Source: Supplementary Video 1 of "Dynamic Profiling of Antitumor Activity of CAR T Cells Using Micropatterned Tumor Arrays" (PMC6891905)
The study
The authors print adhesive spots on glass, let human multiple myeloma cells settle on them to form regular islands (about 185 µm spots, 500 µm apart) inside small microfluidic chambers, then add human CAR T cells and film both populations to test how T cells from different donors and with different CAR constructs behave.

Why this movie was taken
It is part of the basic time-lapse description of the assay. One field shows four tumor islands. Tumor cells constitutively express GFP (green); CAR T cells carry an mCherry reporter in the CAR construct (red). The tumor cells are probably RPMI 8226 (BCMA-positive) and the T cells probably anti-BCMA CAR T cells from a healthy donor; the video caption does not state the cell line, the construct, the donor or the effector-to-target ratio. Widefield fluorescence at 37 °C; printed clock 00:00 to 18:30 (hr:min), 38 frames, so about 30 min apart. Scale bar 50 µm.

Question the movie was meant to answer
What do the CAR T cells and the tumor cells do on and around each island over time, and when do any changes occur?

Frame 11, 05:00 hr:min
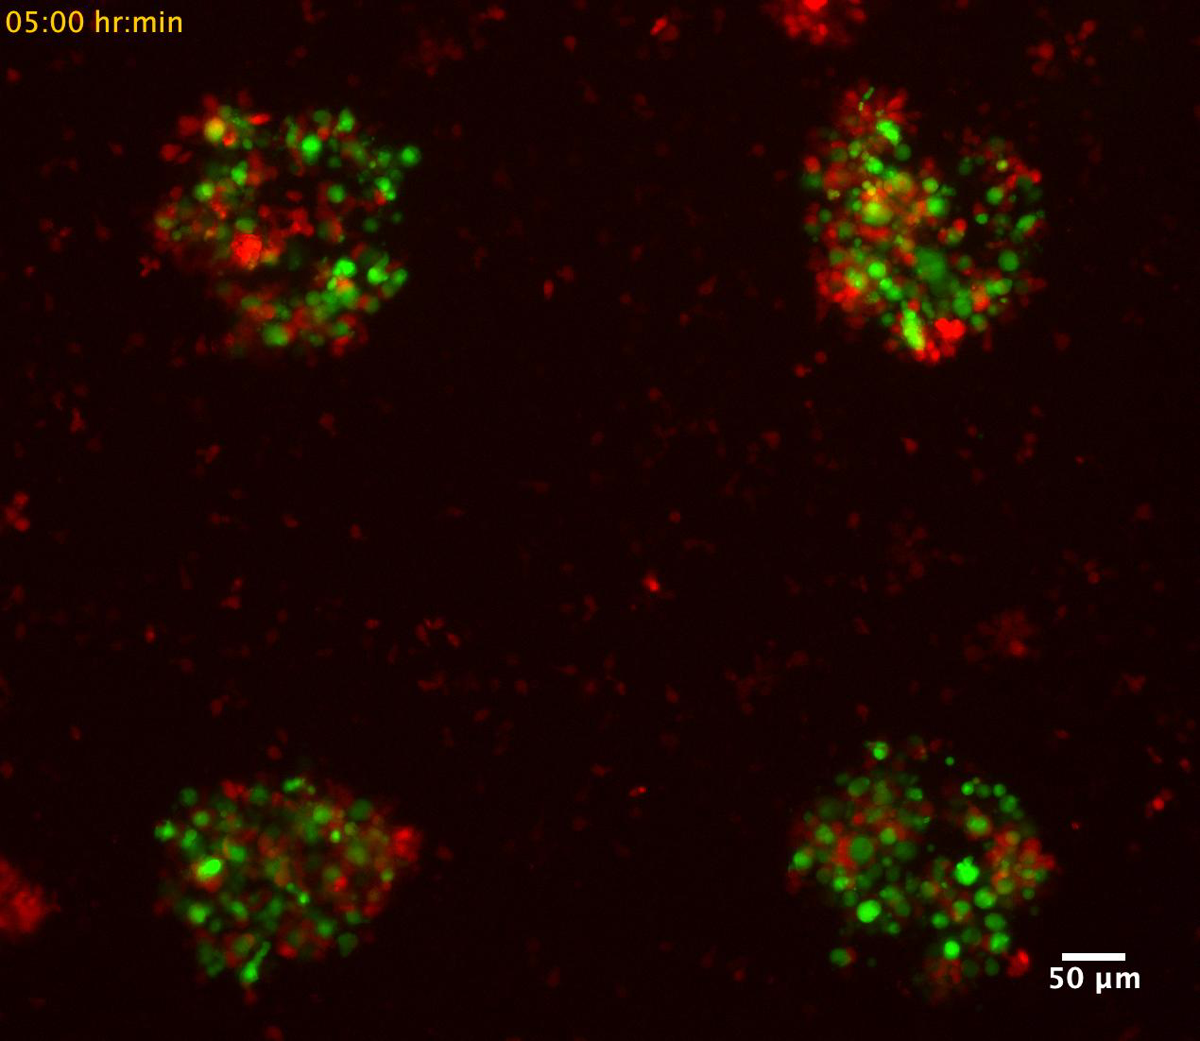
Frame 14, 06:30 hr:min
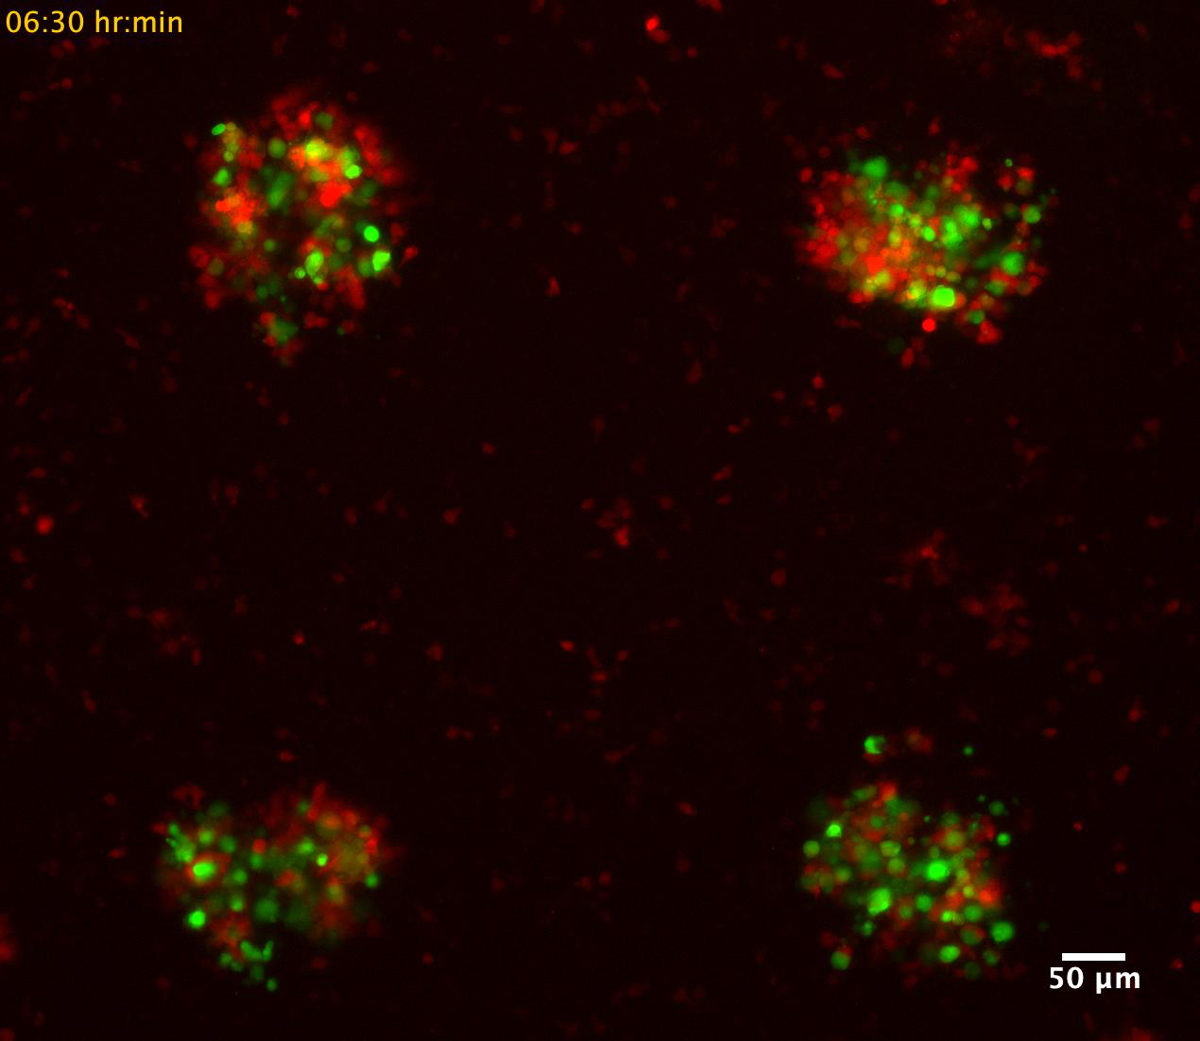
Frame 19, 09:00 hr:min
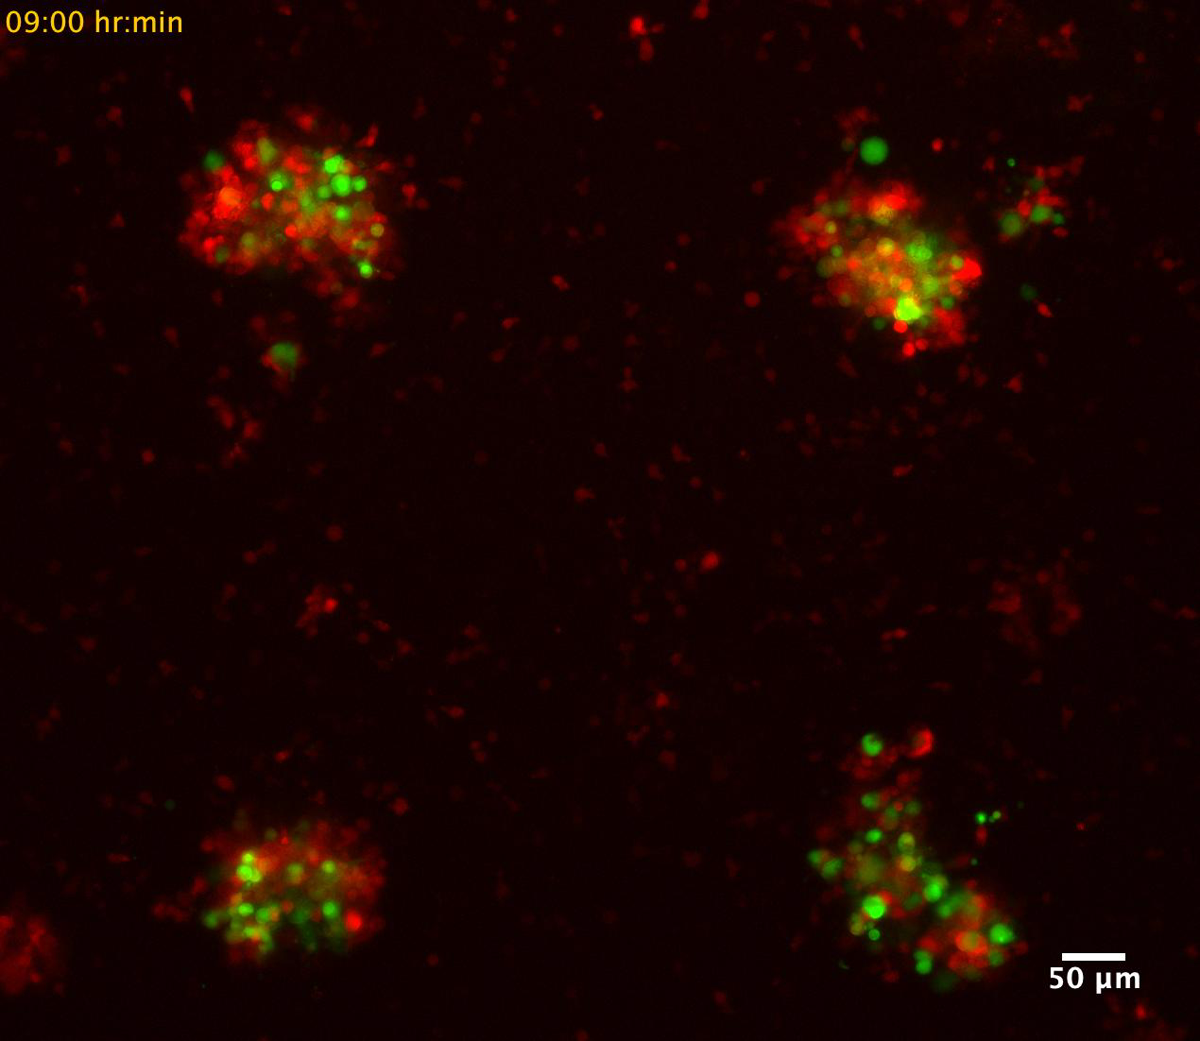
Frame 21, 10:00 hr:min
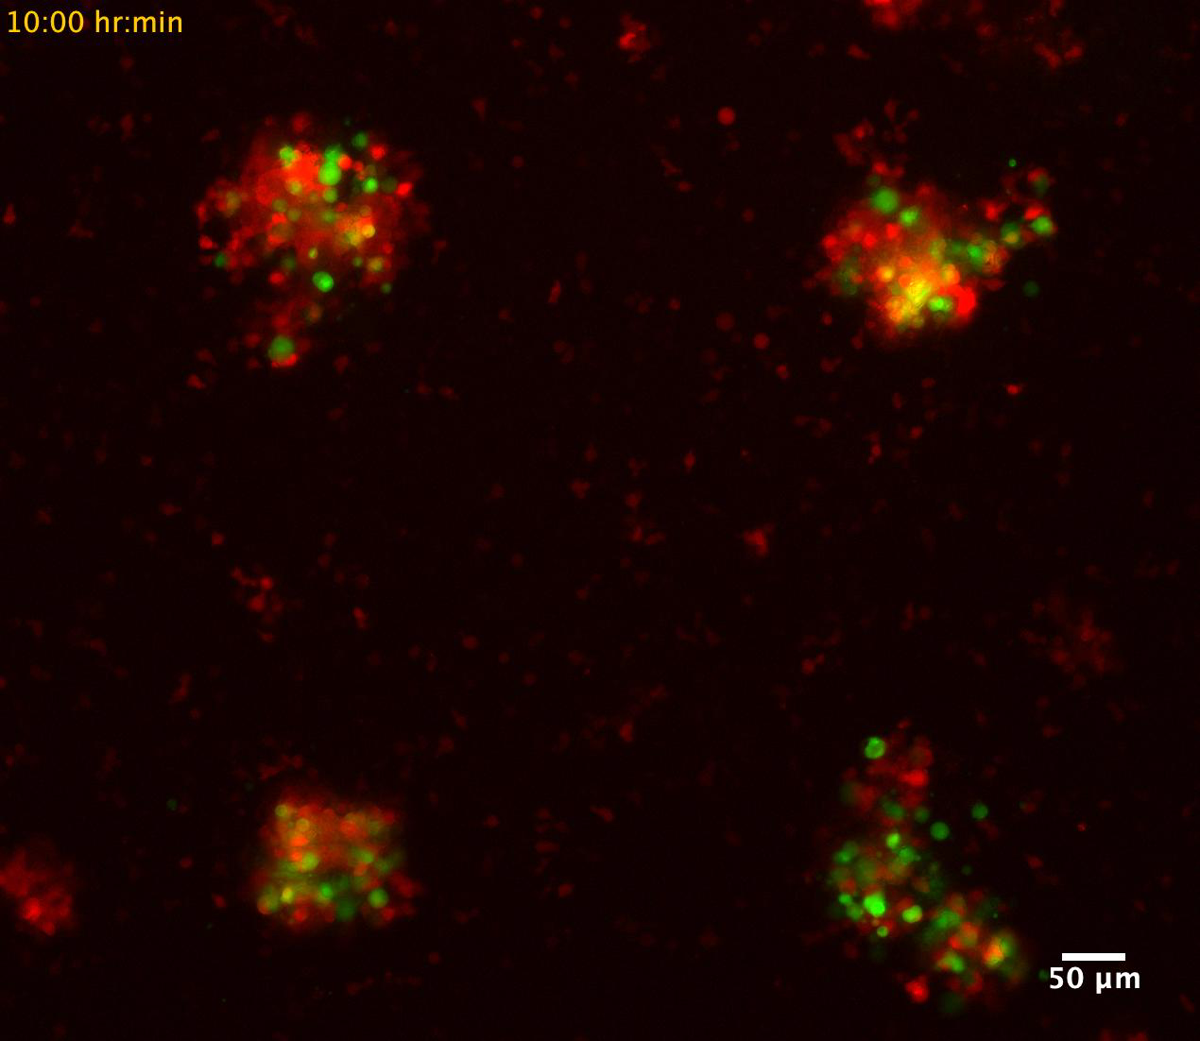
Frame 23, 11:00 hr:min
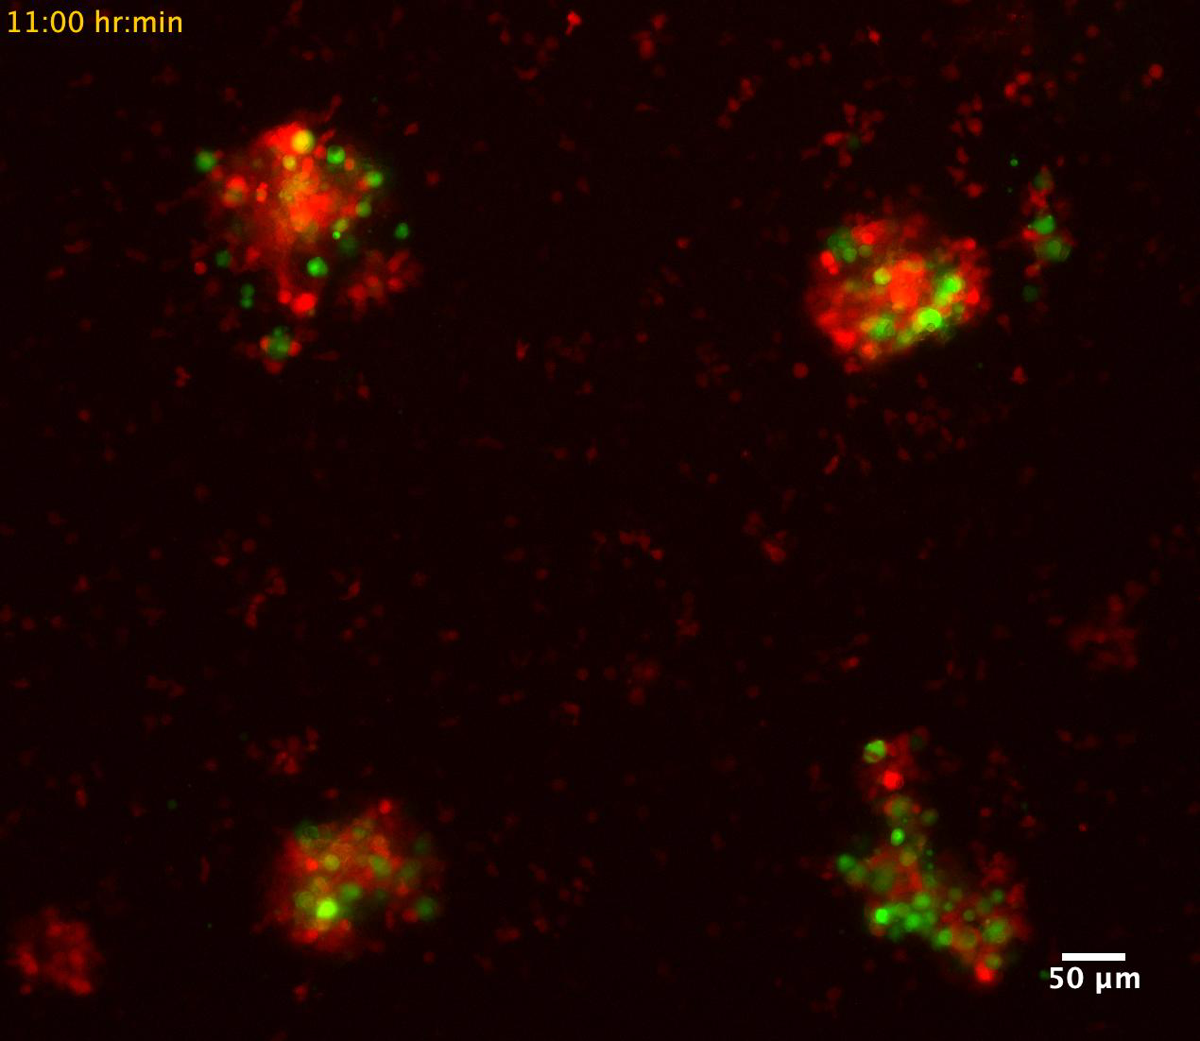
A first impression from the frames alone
GFP falls in near parallel on all islands despite a two- to threefold difference in T cell load. Earlier measurements in the notes show each island keeping most of its GFP until about 05:00, falling fastest as aggregates form, and ending at 28-35%, although the upper two islands carry two to three times the mCherry of the lower two. Contact-limited killing would normally scale with local effector number. Inference: killing may be limited by something the islands share, such as the time T cells need to activate, saturation of useful contacts, a diffusible cytokine in the small chamber, or a common fraction of susceptible tumor cells. A shared optical or culture effect is also possible, though one isolated tumor cell above the lower-right island does not dim.

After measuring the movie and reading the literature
Tumor islands fade alike despite unequal T cells
In one film, four of four tumor islands lost their green signal on a similar schedule although two carried about one and a half to two times more visible killer T cells, which may reflect the paper's own finding that beyond a certain number extra T cells change the final result little, but four islands cannot settle it.

The cause of this pattern could not be tested: the movie has no island without T cells and no second field. What can be seen is that four of four tumor islands attacked by CAR T cells dim on a similar schedule. GFP holds to about 4 h, falls 11-13% per hour from 5 to 10 h, and ends at 31-40%. The upper and lower pairs differ by at most 5 percentage points at the times compared, although half-times spread over 3.4 h.

The T cell difference is real but overstated. mCherry is 1.5-2.1 times higher on the upper pair, 1.2-1.6 times per unit of starting tumor signal, and by area anything from 1.4 to 3.6 times depending on threshold. The excess comes from clumps of T cells that formed off the islands and merged with them. About half of the T cells carry no label.

Crosstalk and clipping are too small to matter. Two of two satellite tumor cells that I followed kept their GFP while separate, which speaks weakly against bleaching or a chamber-wide killing factor; one of them had T cells beside it at times. Hiding inside aggregates remains possible for the late loss.

My preferred account is saturation with a modest true difference, about 55%. The paper plots E:T 5 and 10 ending at nearly the same survival and tumor area (Fig. 3c,d) with CAR T areas of about 17,000 and 21,000 um2 (Fig. 4c,g). The movie's pairs, at one threshold about 15,000 and 23,000 um2, resemble these.

Three results count against it. At a higher threshold the lower pair has only 8,300 um2, nearer E:T 2.5, where killing is clearly weaker. At 9 h the paper's two doses are 12-14 survival points apart, and simulation says two islands against two would miss such a gap only 2-16% of the time. And Fig. 1f, another field of four, appears to show the reddest island losing green first.

With four islands, load against half-time gives rank correlations of 0 to +0.8, none meaningful. Upper-left and upper-right were loaded hours apart and reached 70% GFP together, but differ at 90%; one pair is only a lead. Saturating killing, and falling killing per T cell at high density, are already in print (PMC5375173, PMC6707257), as is number-dependent cooperative killing at low numbers (PMC9166723). What is left as new is the island-by-island form, which this movie cannot establish.

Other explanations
(1) The true effector difference is smaller than mCherry suggests (about 20% as the main cause; likely contributes to the best account). For: ratio set by threshold, 1.2-1.6 per initial tumor GFP, bright clumps, about half of T cells unlabelled. Against: an excess remains at all 7 thresholds.
(2) A shared activation clock (about 12%). For: UL and UR loaded hours apart, same 70% time (1 pair). Against: the paper's onset moves from 1 to 3 h with dose; UL and UR differ at 90%.
(3) A shared diffusible factor (about 5%). Against: 2 of 2 followed satellite cells kept GFP while separate; weak, since these could be resistant and LR-top touched T cells.
(4) Bleaching, culture decline or optical hiding in aggregates (about 6% as main cause). Against: satellites, and paper controls at about 88% by 18 h. Hiding may add to late loss and was not tested.
(5) Crosstalk (about 2%): slope at most 0.02; correction keeps curves near-parallel.

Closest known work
PMC6891905 (source, opened): nearest; same assay, doses E:T 5 and 10 end alike. Differs: dose averages, not neighbouring islands.
PMC6707257 (opened passages): human CTL per-capita killing falls sharply as E:T rises; bulk FACS assays and an agent model.
PMC5375173 and PMC5225319 (opened passages): killing saturates with CTL and target density; simulations.
PMC9166723 (opened passages): many spheroids with counted T cells; killing rises with T cell number and cooperatively. This is the contrary result, at low T cell numbers.
PMC8410835 (abstract only): additive cytotoxicity.
Left as new: only the island-by-island form within one chamber, n = 4, unproven.

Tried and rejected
Scale bar inside the LR region gave a false 0.47 ending; masked, 0.35. Crosstalk, clipping and illumination are too small to explain the match. My earlier statement that two islands against two 'could not reveal' the paper's mid-course gap was too strong: simulation gives a 2-16% chance of missing a 14-point gap. The E:T 5 / E:T 10 area match holds only at some thresholds. Within-island local test: null, no positive control, not counted. Blob counts start near 50 per island against the paper's 77-79, so they undercount and are unreliable late. Satellite identity was followed for 2 cells only; the UR group was not resolved.

